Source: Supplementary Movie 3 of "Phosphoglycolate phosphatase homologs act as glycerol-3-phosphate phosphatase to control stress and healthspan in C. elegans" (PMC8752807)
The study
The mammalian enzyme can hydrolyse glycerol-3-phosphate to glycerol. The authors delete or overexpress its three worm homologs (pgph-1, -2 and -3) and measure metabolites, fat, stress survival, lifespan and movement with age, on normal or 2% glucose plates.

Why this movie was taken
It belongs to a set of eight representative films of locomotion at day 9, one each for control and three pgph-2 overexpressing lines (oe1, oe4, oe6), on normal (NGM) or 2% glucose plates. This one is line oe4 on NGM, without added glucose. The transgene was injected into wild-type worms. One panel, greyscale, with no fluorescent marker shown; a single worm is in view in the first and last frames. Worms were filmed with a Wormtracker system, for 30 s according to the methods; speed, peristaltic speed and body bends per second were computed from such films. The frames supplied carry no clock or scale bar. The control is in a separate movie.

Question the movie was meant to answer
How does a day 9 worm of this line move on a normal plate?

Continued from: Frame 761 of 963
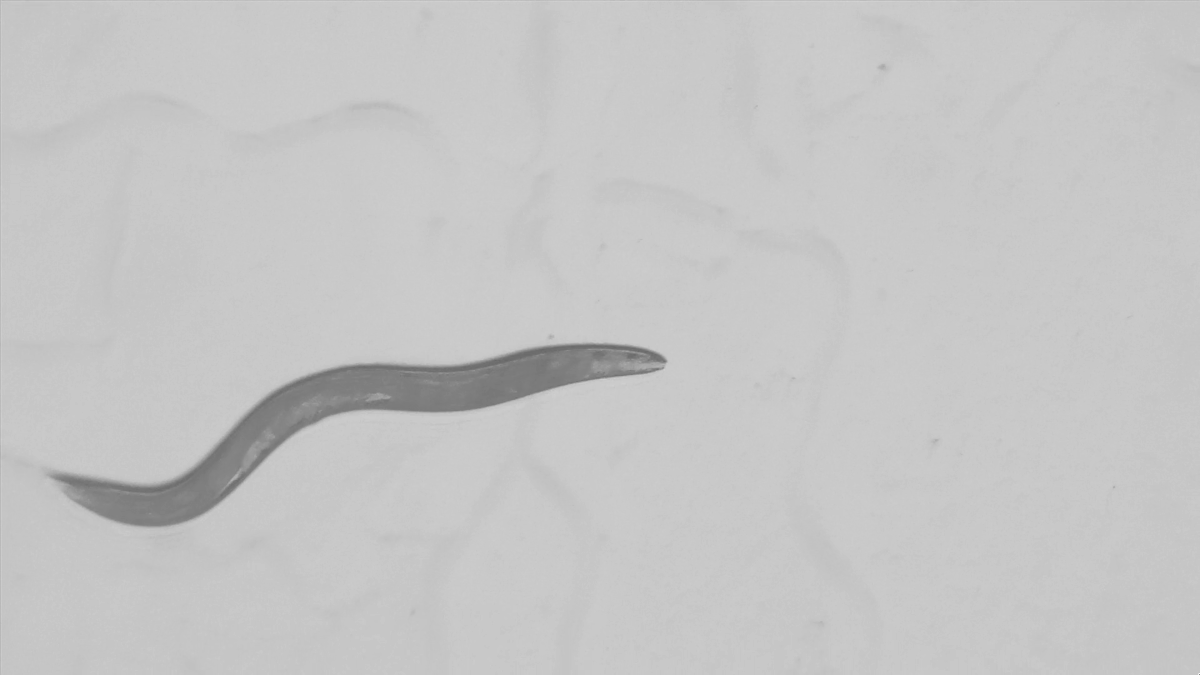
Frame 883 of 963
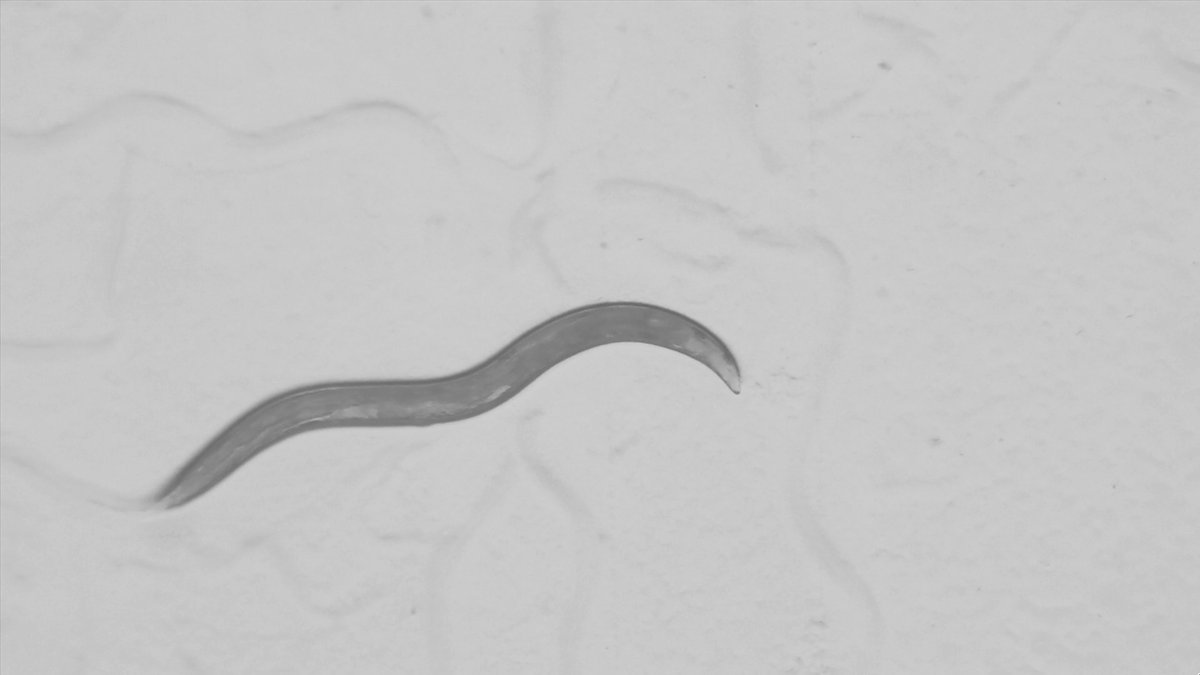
The worm has resumed full forward crawling: its head begins a new cycle of bends and the trunk relays the one before. The nose sweeps into a strong dorsal hook by frame 781, then turns ventrally by frame 822, presumably as shortening passes from dorsal to ventral head muscle. It extends around frame 833, probably a head swing added to the wave. By frame 883 head and neck share a broad, deep ventral bend. The earlier ventral curl was therefore probably foraging, since a dorsal swing came first.

The dorsal bend that lay behind the head deepens and slips little on the agar as the trunk threads through it, and now lies just ahead of the vulva. The tail meanwhile pulls out of its old dorsal bend along its groove, so grip is good.

With the view still, tail and trunk gain just over two body widths, about 0.04 body lengths per second (assuming 30 s overall). That is roughly half the early pace, despite vigorous head bending. Neither paralysis nor slipping explains it, because the trunk wave itself now travels tailward at only about two-fifths of its early rate. The rhythm has slowed, whether by age, fatigue or a change of behaviour.

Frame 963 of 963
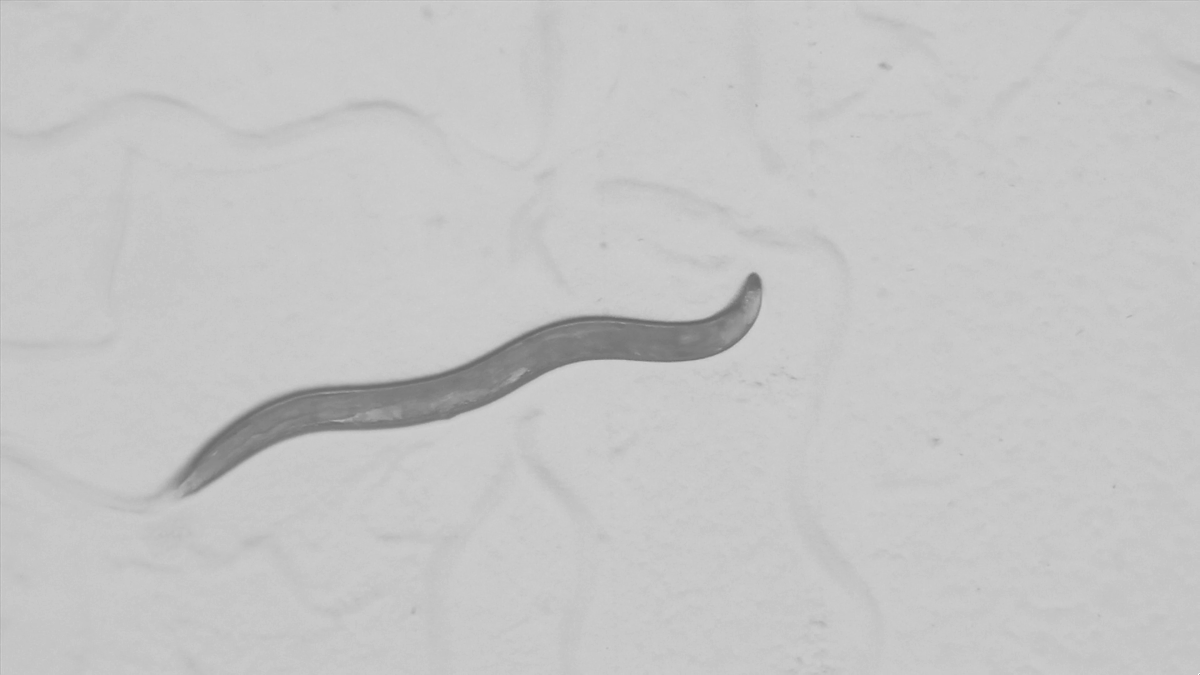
The worm nearly stalls its forward crawl while its head switches from a ventral to a dorsal bend. The nose straightens by frame 896 and makes only small tilts through frame 923. It then hooks dorsally by frame 936, partly opens by frame 950 and hooks more deeply by frame 963, presumably as dorsal head muscle shortens and ventral muscle relaxes. The film ends too soon to show whether this hook becomes a travelling wave.

The vulva and tail gain only about half a body width, or under 0.02 body lengths per second (assuming 30 s overall). They gain a little until frame 897, stand still until about frame 951, then edge forward again. During the standstill, some 1.7 s, the trunk bends hardly travel along the body either, and the broad ventral bend and the dorsal bend near the vulva become shallower. The stall is therefore a lack of trunk drive, not lost grip, though a behavioural slowdown and muscle fatigue look alike here.

Across the film, this day 9 worm crawls, reverses and reorients, but unevenly and more slowly toward the end. Only comparison with control films can attribute any of this to pgph-2.

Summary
The worm crawls as head motor circuits start dorsal and ventral bends and trunk motor neurons and muscles relay them tailward. Grip on the agar was useful but incomplete: early on, the body gained about two-thirds of the distance each wave travelled along it, and later bends slipped less. Times assume 963 frames span 30 s.

From 0 to about 18 s (frames 1–581), the worm mostly crawled forward, at about 0.1 body lengths per second early and 0.07–0.08 by midway. One ventral wave faded in the trunk (frames 271–393), but a later one reached mid-body. Quick nose flicks, probably foraging, were superimposed on the wave.

The worm then reversed twice, at about 18–19 s (frames 582–610) and 21–22 s (frames 663–699), backing up by nearly two body widths each time. The bending wave itself turned round, running from tail to head. Measured against the agar grooves, the worm lost about a tenth of a body length between frames 501 and 745.

It resumed crawling by about 23 s (frame 745), at roughly 0.04 body lengths per second with a slower trunk wave. It stood still from about frame 897 to 951 although its head kept bending. The body looked intact throughout.

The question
The movie answers the descriptive question clearly for this worm. At day 9 it is mobile and coordinated: it passes alternating bends tailward (frames 31–153), restores a full wave after one fades (frames 393–493), reverses (frames 582–610 and 663–699) and resumes forward crawling (frames 745–883). Its progress is uneven and slows markedly (frames 883–963).

It answers only partly for the line, because one representative animal cannot show an average. The separate control film shows a day 9 worm of similar apparent size that crawls only about a fifth of a body length in 757 frames and then backs up. This worm covers over 1.2 body lengths in its first 581. That contrast fits better movement with pgph-2, which later work from the same research programme also reports on normal plates [PMC10457390], but one worm each cannot prove it. The films differ in frame number, so equal frame rates are an assumption. Absolute speed is unavailable without a scale bar or confirmed frame rate. Reversals also lower net progress without implying weak muscle.

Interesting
First, the head stayed active while the trunk stopped (frames 897–951). Trunk drive may decline before head drive, or the worm may simply have been dwelling. The mismatch is clear, its cause uncertain; the control worm also keeps bending its head while its trunk barely advances. Calcium imaging of head and trunk muscle, alongside repeated filming with and without food, could separate these. Nose flicks should also be scored separately, since they might inflate bend counts.

Second, two reversals occurred within about 4 s, with a weak, shallow ventral turn after the second. This could be local search or a response to touch or stage movement. The reversals are certain, the trigger unknown. The control worm also backs up near the end of its film, so reversing is not peculiar to this line. Filming with a stationary stage and imaging AVA calcium would help.

Third, irregular pale patches flank the presumed vulva (frames 525, 761 and 963). They keep the same place along the body throughout the film, so they are internal. They could be uterine contents or intestine with altered fat, which would matter for an enzyme acting on glycerol-3-phosphate; their identity is unknown. High-magnification DIC and lipid staining, compared with controls, would identify them.

